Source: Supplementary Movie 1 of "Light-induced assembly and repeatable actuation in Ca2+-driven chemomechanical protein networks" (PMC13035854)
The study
No cells are filmed. The authors purify Tcb2, a 25 kDa calcium-binding protein from the ciliate Tetrahymena thermophila, made in E. coli, and study how it responds to calcium in vitro. In the light experiments it is mixed with calcium held by DMNP-EDTA, a chelator that releases calcium under 365 nm light. A digital micromirror device sets where and when the light falls.

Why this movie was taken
It introduces the system. It is a compilation opening with a title card. The text cites Part 1 for Tcb2 given calcium, for light patterns (a moving spot and a sustained circle, usually 75 µm across) and for switching the light off; which clips are included, and their order, is unsure. In the last clip, labelled 0.125 Hz (8 s per cycle), the left panel shows the light pattern as a yellow spot travelling in a circle; the right is the sample, apparently label-free DIC, with a clock in seconds and a 50 µm scale bar. Clips may have separate clocks.

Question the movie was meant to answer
What, if anything, does the Tcb2 solution do when calcium is supplied or released by light, and where and when relative to the light?

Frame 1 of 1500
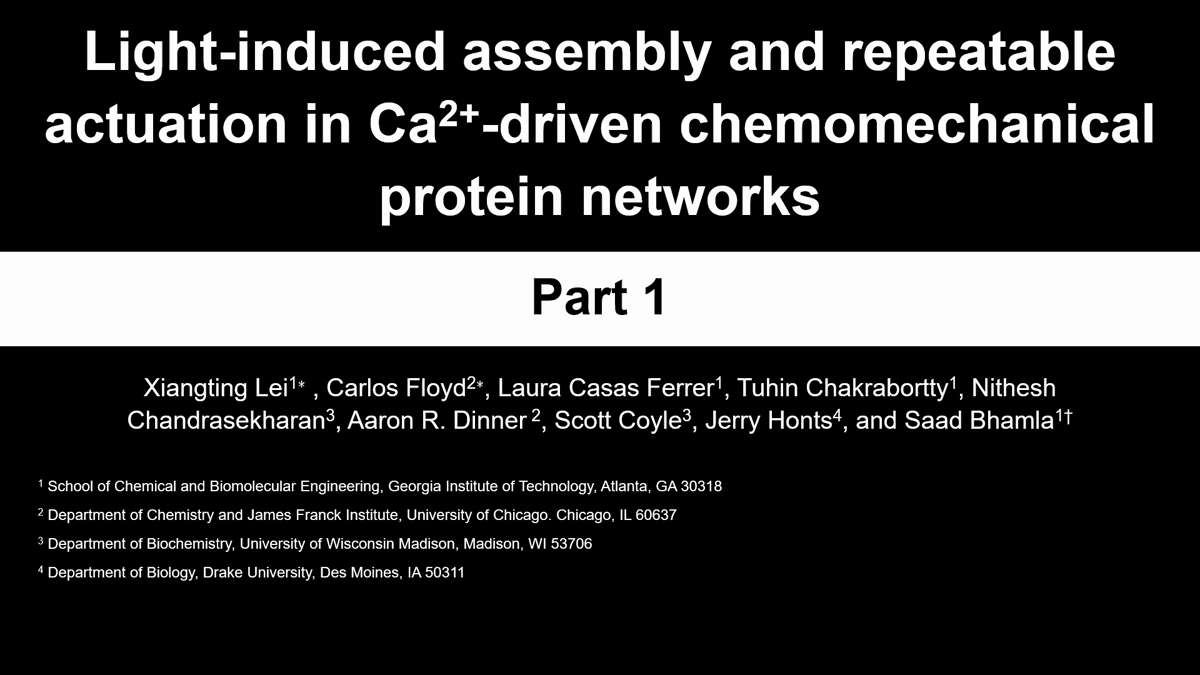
The system is a single purified protein, Tcb2, with no cells, motors or ATP supply described. In Tetrahymena, Tcb2 belongs to the calcium-binding proteins of the cell cortex, and it carries EF-hand motifs. In EF-hand proteins generally, bound calcium shifts the fold and can expose surfaces that grip partners. If Tcb2 molecules grip one another this way, calcium could turn a solution of 25 kDa proteins into a connected network, and further binding could change the network's shape or tension. The energy would then come from calcium binding, unlike actomyosin, where ATP hydrolysis drives the motor.

DMNP-EDTA supplies the switch: it holds calcium tightly until 365 nm light cleaves it and its affinity collapses. Calcium should then rise where the light falls, spread by diffusion, and be recaptured by intact chelator nearby, so the protein's response need not match the light's edge or timing. The experiment probes exactly that, using calcium supply, patterned light and its removal.

No sample is visible yet. This frame is a title card, and its words "assembly" and "repeatable actuation" are the authors' conclusions, so the protein's starting state and any response remain to be seen.

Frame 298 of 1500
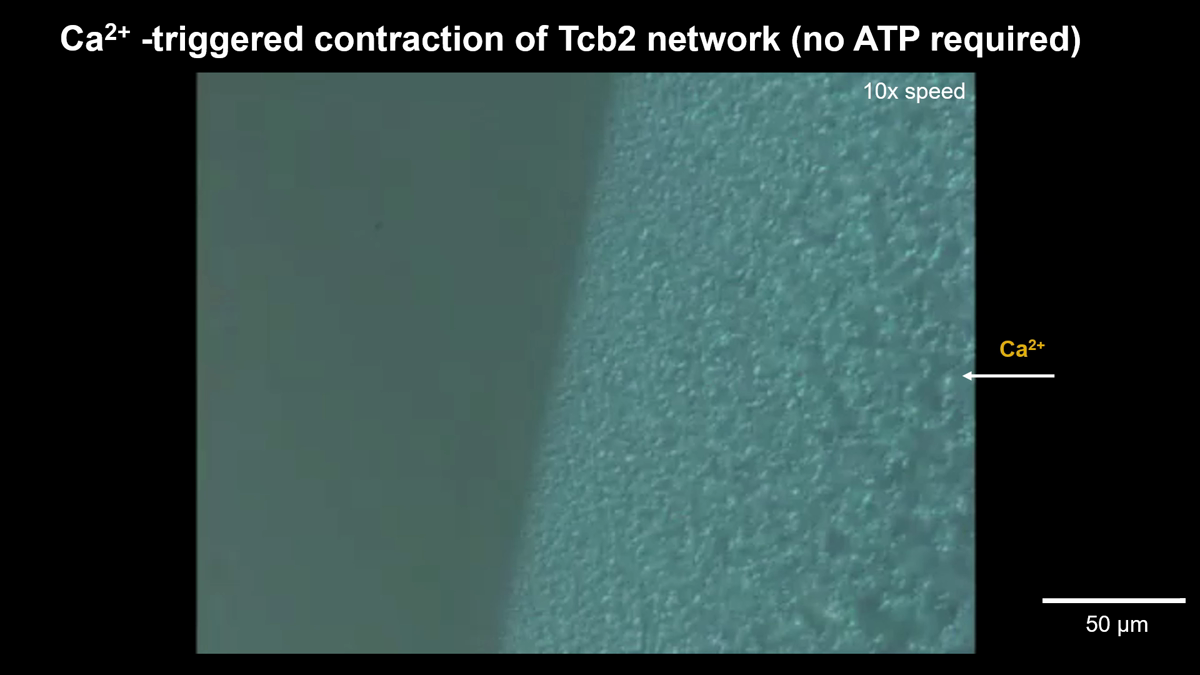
Tcb2 appears to have assembled on the side where calcium enters. The protein there forms a dense granular mesh, which ends abruptly at smooth, featureless material some 130-160 µm from the calcium-side edge of the field. This clip supplies calcium directly, without light. If the smooth side is unreacted Tcb2 solution, the sharp edge suggests a front: free protein soaks up incoming calcium, so the ion advances only as binding sites fill, and assembly probably switches on above a threshold. Plain diffusion without such binding would tend to give a softer border. The edge could instead be the boundary of a sample already in place.

The mesh is finest at the front and coarser, with wider gaps, toward the calcium source. Protein there has probably had more calcium for longer, letting strands bundle or draw together, though uneven focus could contribute. Contraction and "no ATP required" are the caption's claims; this single view shows no movement. Inward displacement of the mesh would support contraction, whereas an advancing edge alone would indicate assembly.

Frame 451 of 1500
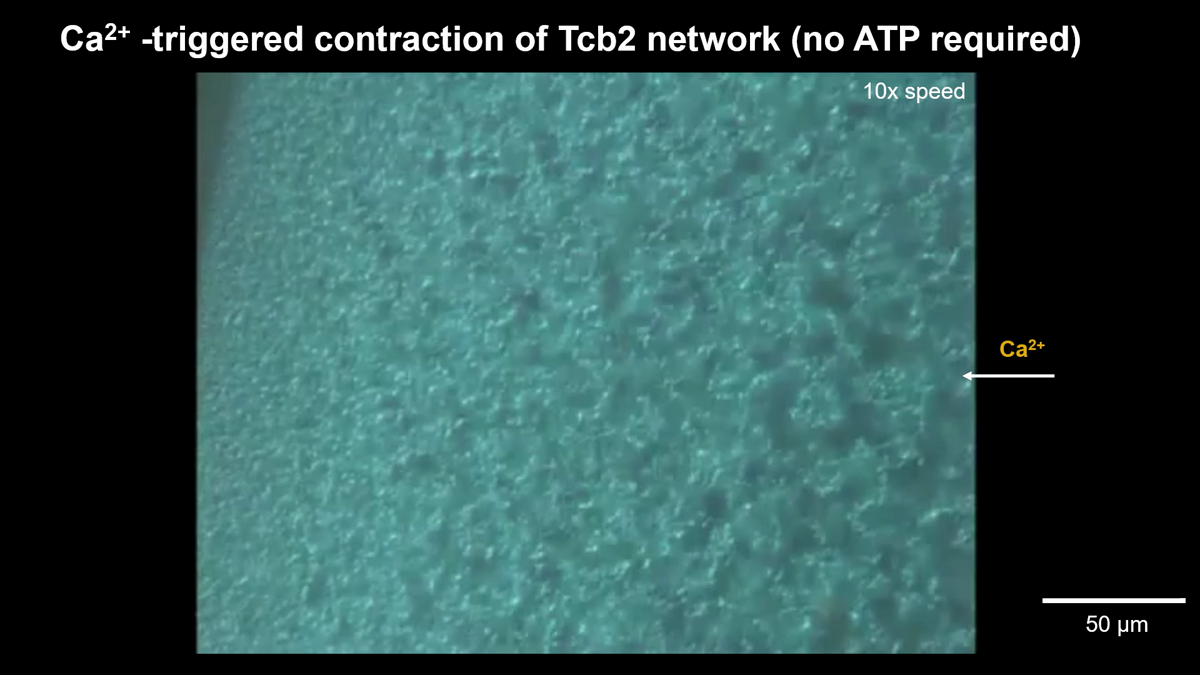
Tcb2 is doing two things at once: assembling at a front that moves away from the calcium source, and contracting behind it. The front crosses about 130 µm of smooth solution and stays sharp, so calcium probably has to fill fresh binding sites before it can pass. It slows only slightly. The advance rules out a pre-existing sample boundary.

Just behind the front, the newly formed mesh moves the opposite way. The same strands can be followed sliding 15-20 µm back toward the calcium source, while mesh deeper in shifts about 5 µm and then stands still. Each newly assembled strip repeats this: it is drawn back as the front leaves it, then settles. Because the young mesh moves farther than the older mesh it is pulled against, the stretch between them shortens by roughly a quarter. Drift of the whole sample would carry all of the mesh equally, and inflow from the source would push the mesh away from it, so contraction is the better reading.

The ring-shaped clump near the source hardly moves because it lies in mesh that has nearly finished settling. Strands there have probably bundled, since grain coarsens and gaps open as mesh ages. Near the end, front and grain stop together, so the clip is probably held on its last image.

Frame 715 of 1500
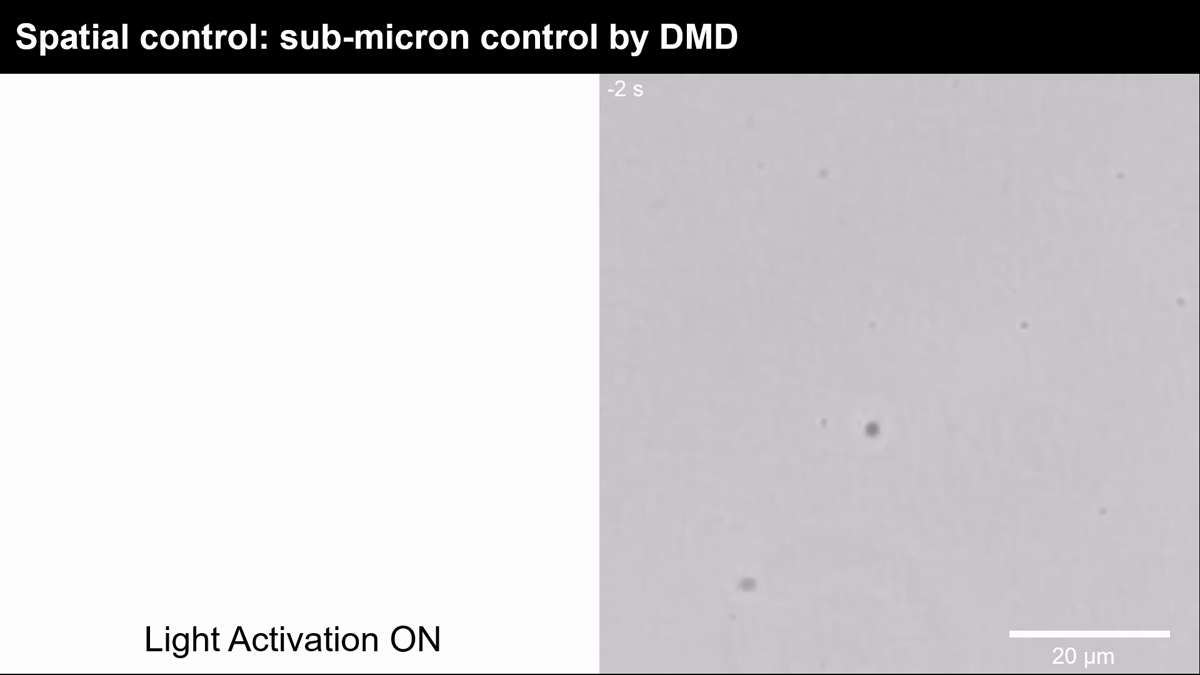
In this new light-control clip, Tcb2 appears to be at rest and dispersed. The clock reads -2 s, presumably before illumination, and the solution is smooth, with none of the mesh that direct calcium produced. Single 25 kDa proteins are only a few nanometres across, far too small to resolve, so dissolved Tcb2 should look like this. DMNP-EDTA is probably holding free calcium below the assembly threshold, although a very fine network could escape this contrast. The few specks, up to about 2 µm, may be stray aggregates or debris.

The pattern panel is empty despite its "Light Activation ON" label, so a response to light cannot be judged yet. The caption's sub-micron control may describe the projected light rather than the protein. Free calcium typically diffuses a micrometre within milliseconds and tens of micrometres in a second, so a sharply confined network would require rapid capture by intact chelator or Tcb2 itself.

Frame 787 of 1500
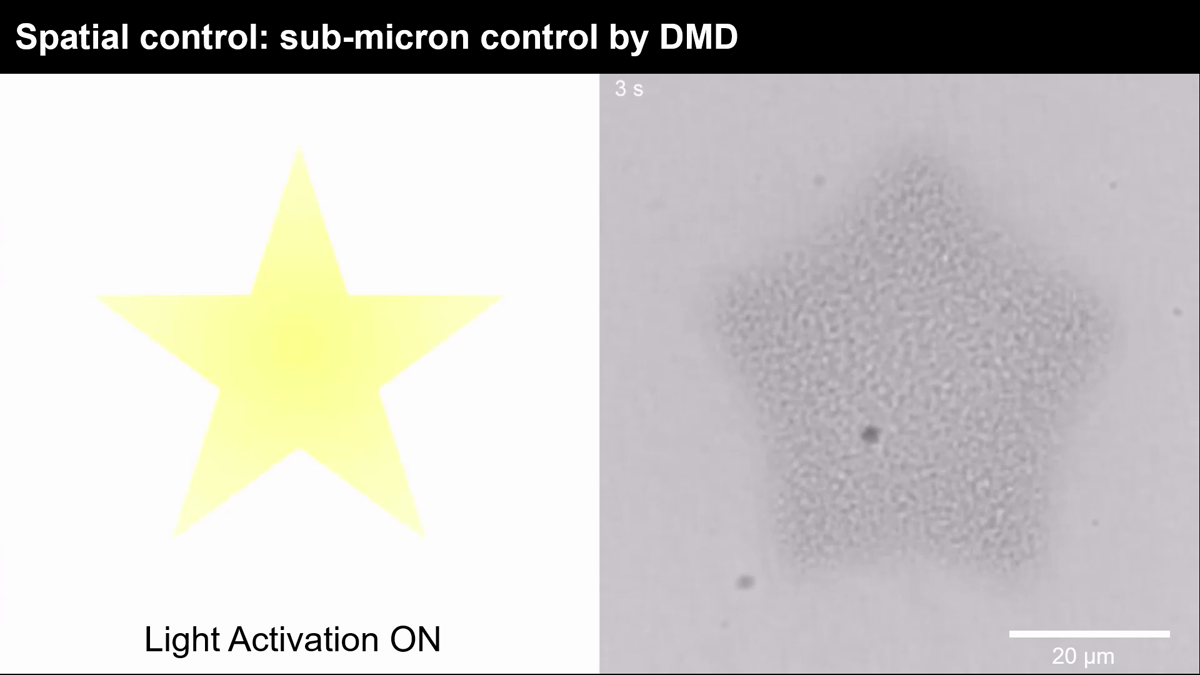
Light-released calcium is switching Tcb2 from dispersed protein to a mesh, within about a second and mostly where the light falls. The solution is smooth at -1 s, a faint star is already present when the pattern appears at 0 s, and a fine grain fills it by 1 s. By 3 s the grain is about twice as strong and coarser. This speed fits earlier work, in which full-power light raised Tcb2 networks within about 200 ms (PMC12661445).

The mesh also spreads as it thickens. At 1 s it covers roughly as much area as the pattern but falls short of the tips; by 3 s it reaches them and covers nearly twice the pattern's area. Calcium is probably released throughout the lit region and then leaks out, so assembly starts where it accumulates most and later fills the edges.

The protein star is blunter than the pattern: if the panels match in scale, mesh reaches up to about 8-10 µm outside it, most in the notches, but scarcely past the tips. Calcium from neighbouring arms would add up in a notch, whereas a tip loses it on several sides; stray light could also contribute. Intact chelator and Tcb2 probably capture the rest. Sub-micron precision therefore does not describe this mesh. Its grain and an embedded speck move under 1 µm without converging, so this star shows no clear contraction.

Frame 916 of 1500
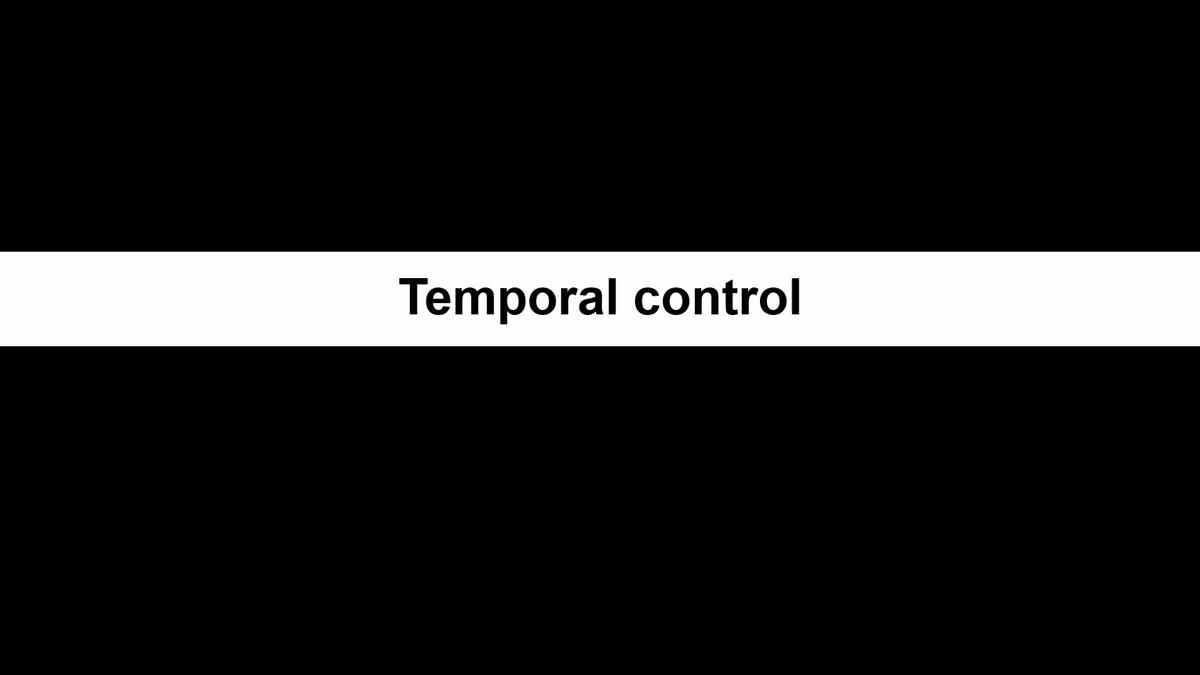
Tcb2 shows no new behaviour here. The star-shaped mesh is replaced by smooth solution, but the clock has jumped back from 3 s to -2 s and the same specks lie in nearly the same places, so the clip has probably restarted. The protein has not been shown to dissolve, and whether assembly reverses is still open.

The "Temporal control" card turns to that question. When light stops, calcium release should stop, but Tcb2 would let go only if free calcium then falls. Intact DMNP-EDTA could bind it, and diffusion into the surrounding dark solution could dilute it. Disassembly would then be limited by how fast calcium leaves the protein and the bonds between molecules break, so it could be slower than assembly. Photocleavage itself is irreversible, so repeated cycles should use up local chelator unless fresh molecules diffuse in. A mesh that fades while the clock runs forward would support reversibility.

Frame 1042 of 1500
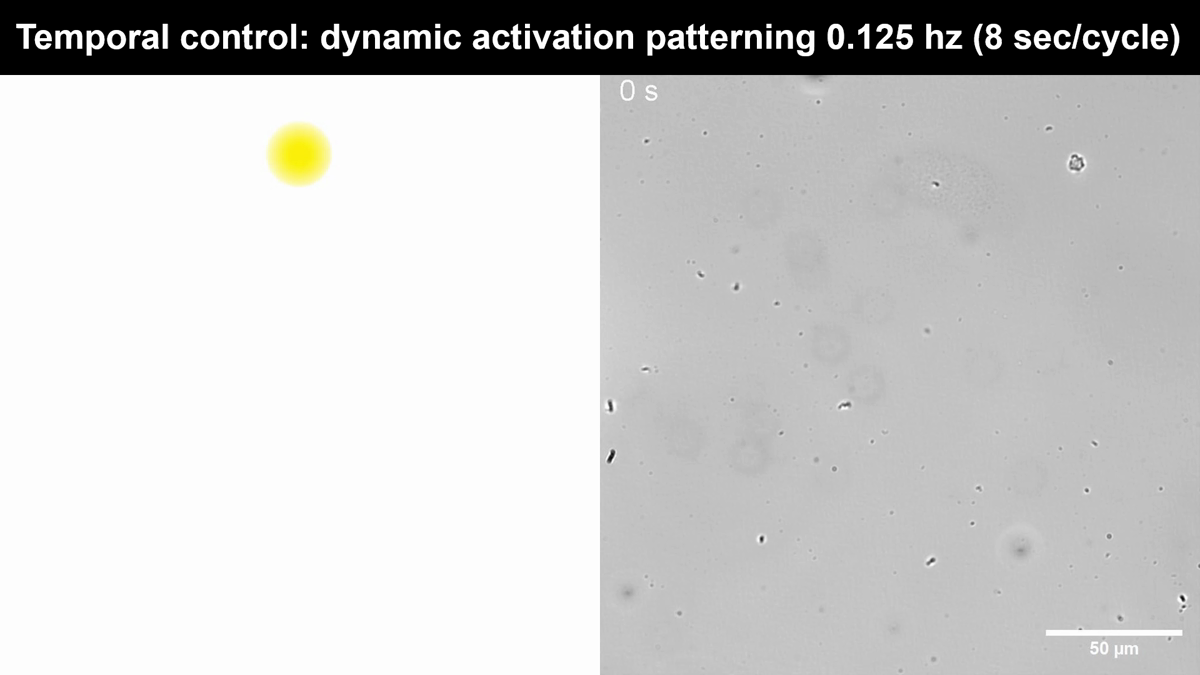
Tcb2 appears to be starting to assemble along a short stretch of the light's path, while the rest of the solution stays smooth. This is a new sample area, and at 0 s a faint, fine grain fills a curved patch roughly 40-45 µm long. It resembles the early star and has none of the coarse mesh that formed later.

The patch is longer than the roughly 24 µm spot and bends like an arc, suggesting that calcium was released as the light swept along. If the panels share a scale and the spot circles the middle of its panel, it travels at about 60 µm/s, so the patch represents about three-quarters of a second of travel. It begins near the displayed spot but extends clockwise from it. Whether it lies ahead or behind depends on the unseen direction of travel; the panels may also be slightly out of step.

No mesh marks the rest of the circuit, so this is probably the first lap. Reversal remains untested: grain must fade after the spot leaves.

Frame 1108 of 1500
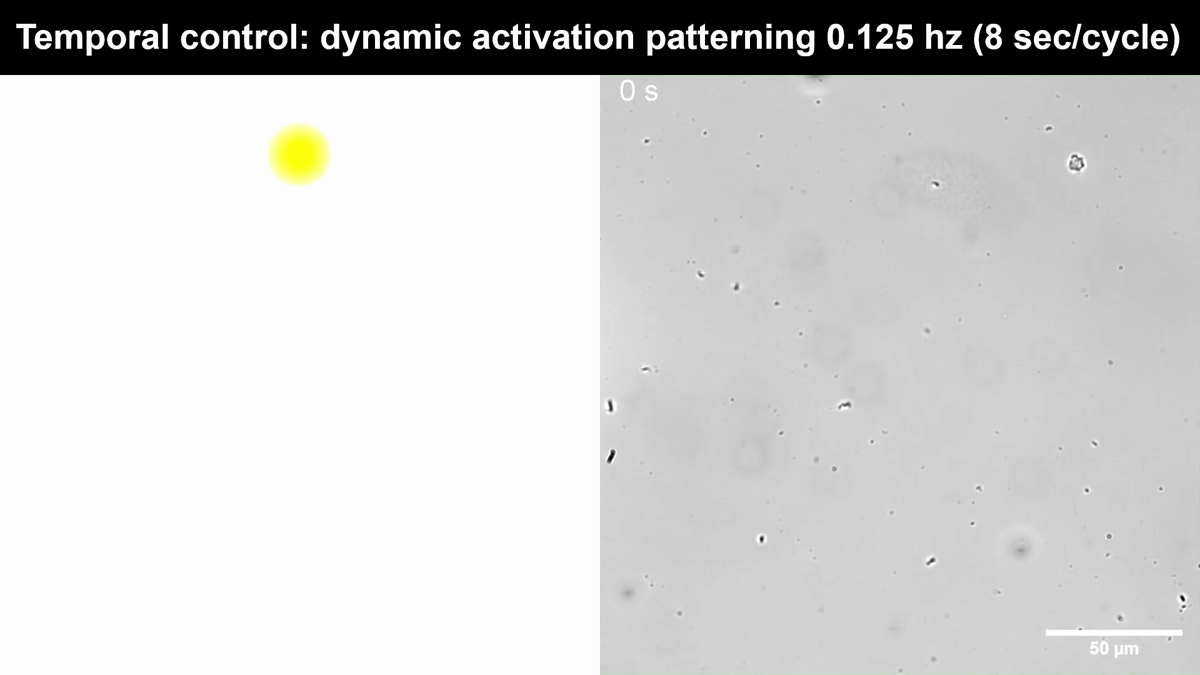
Tcb2 shows no new step here. The clock still reads 0 s, the spot sits at the same point on its circuit, and the specks and faint arc of grain keep their places, so the clip has probably been held or restarted at its first image. The grain looks slightly weaker, but the whole field has brightened and no sample time has passed, so this is not evidence that the protein is letting go.

The starting state itself is informative, though it needs no long earlier exposure. The star was already faintly visible at its own 0 s, and in earlier work strong light raised Tcb2 networks within about 200 ms (PMC12661445), so an arc at 0 s can have formed within the first second of this lap. Its length, about twice the spot's width, fits light that had already swept part of the way. A remnant of an earlier exposure is possible but less likely, because the rest of the circuit is smooth. If the spot drives assembly, fresh grain should appear along its path as the clock advances, and reversibility requires this arc to fade once the light has moved away.

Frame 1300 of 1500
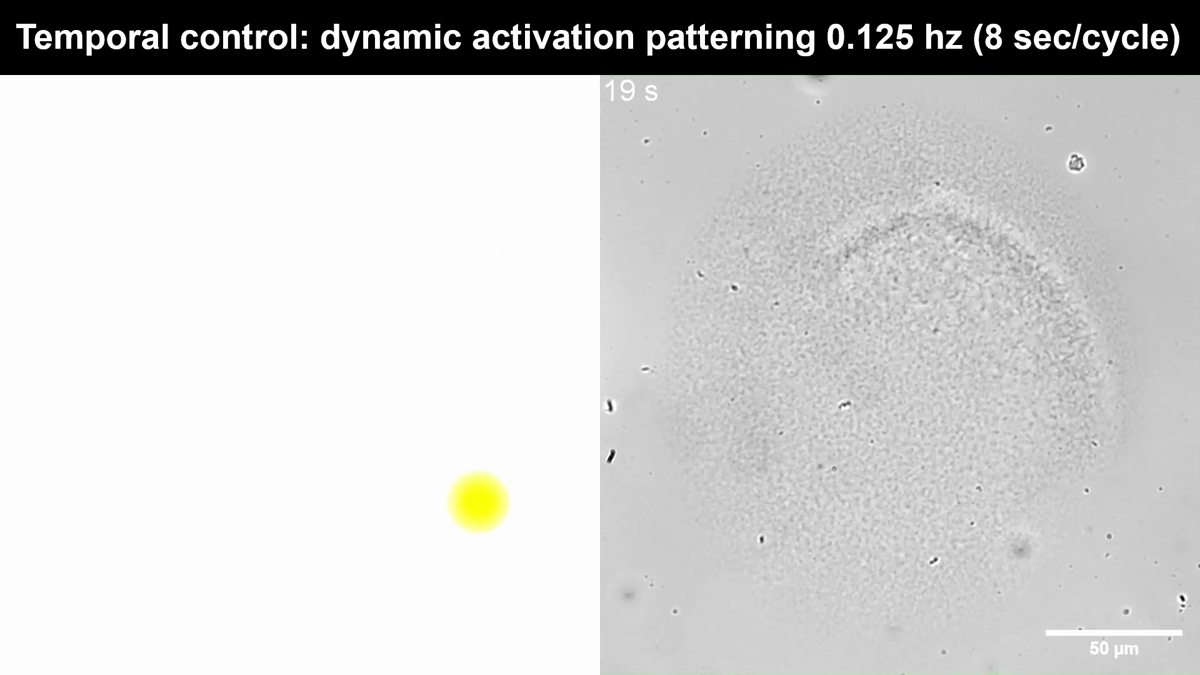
Tcb2 assembly is reversible: mesh forms along the light's path and dissolves behind it. The first arc is gone within about 1-2 s, while fresh grain lines the right of the circuit; by 6 s that stretch is smooth and the left is grainy. Chelator that is still intact and dilution into the dark solution probably strip calcium from the protein. Earlier work likewise found transient Tcb2 networks after brief light pulses and lasting ones after longer pulses (PMC12661445).

On the second lap the balance shifts. Mesh grows coarser, outlasts the spot by several seconds and spreads inward, filling a disc roughly 170-195 µm across by about 16 s. It still lets go at its outer margin: after the spot passes, the disc's edge draws back some 10-15 µm within about 5 s, with little movement of the grain, so this is mainly dissolution.

The third pass then leaves a lasting mark. From about 14 s a dense rim with a paler band outside it forms close to where the old mesh had receded, and new mesh assembles beyond it. It probably forms where the surviving inner network meets newly assembled protein. The specks move only about 1 µm, but most stay fixed even as mesh forms around them, so they cannot report its contraction.

The spot runs clockwise at about 60 µm/s and grain appears ahead of it, as in the first arc, probably because the panels are slightly out of step.

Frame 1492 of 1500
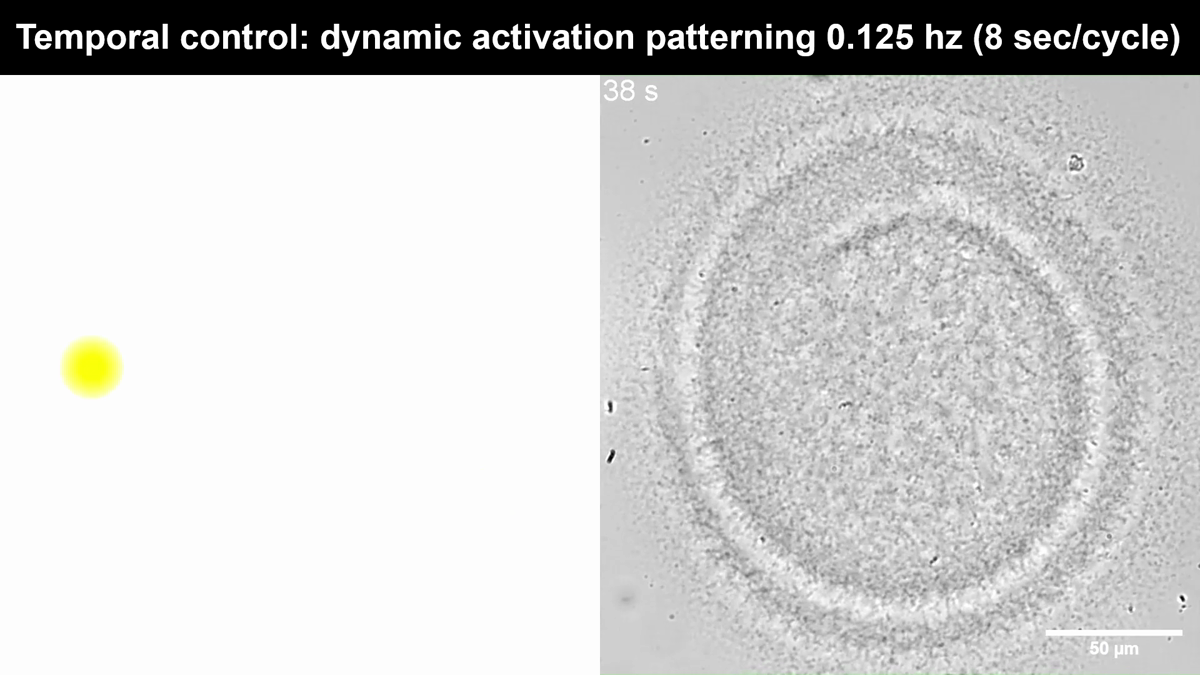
Tcb2 has stopped following the light and now keeps a record of it: mesh laid down by each pass stays assembled while the spot moves on. The dense rim and its paler outer band grow clockwise together, about a second behind the spot, to nearly close by 25 s. The next lap continues outside them, 25-30 µm farther out at the start, making a spiral. Ahead of the advancing rim, the second-lap mesh on the lower and left sides recedes a little before the light returns, and the rim again forms just inside that edge. The spiral therefore marks how far each stretch had let go. After about 28 s Tcb2 mainly thickens and spreads outward, and its margin no longer draws back between passes. Calcium released each lap now probably outpaces recapture, keeping protein above the assembly threshold.

The mesh also tightens slightly. Over about the last 15 s the disc 25-35 µm inside the pale band creeps outward by about 1 µm, while the band and mesh beyond it creep inward by about 1 µm, meeting in the dense zone just inside the band. Opposite directions rule out drift, so a weak local contraction is likely. The specks nearby stay put, probably because they are stuck to glass.

The pale band is about 10 µm wide and crossed by radial strands. Its two sides do not move apart, so it is probably not a tear; protein may have been drained by neighbouring assembly, or the dense edge may bend light there.

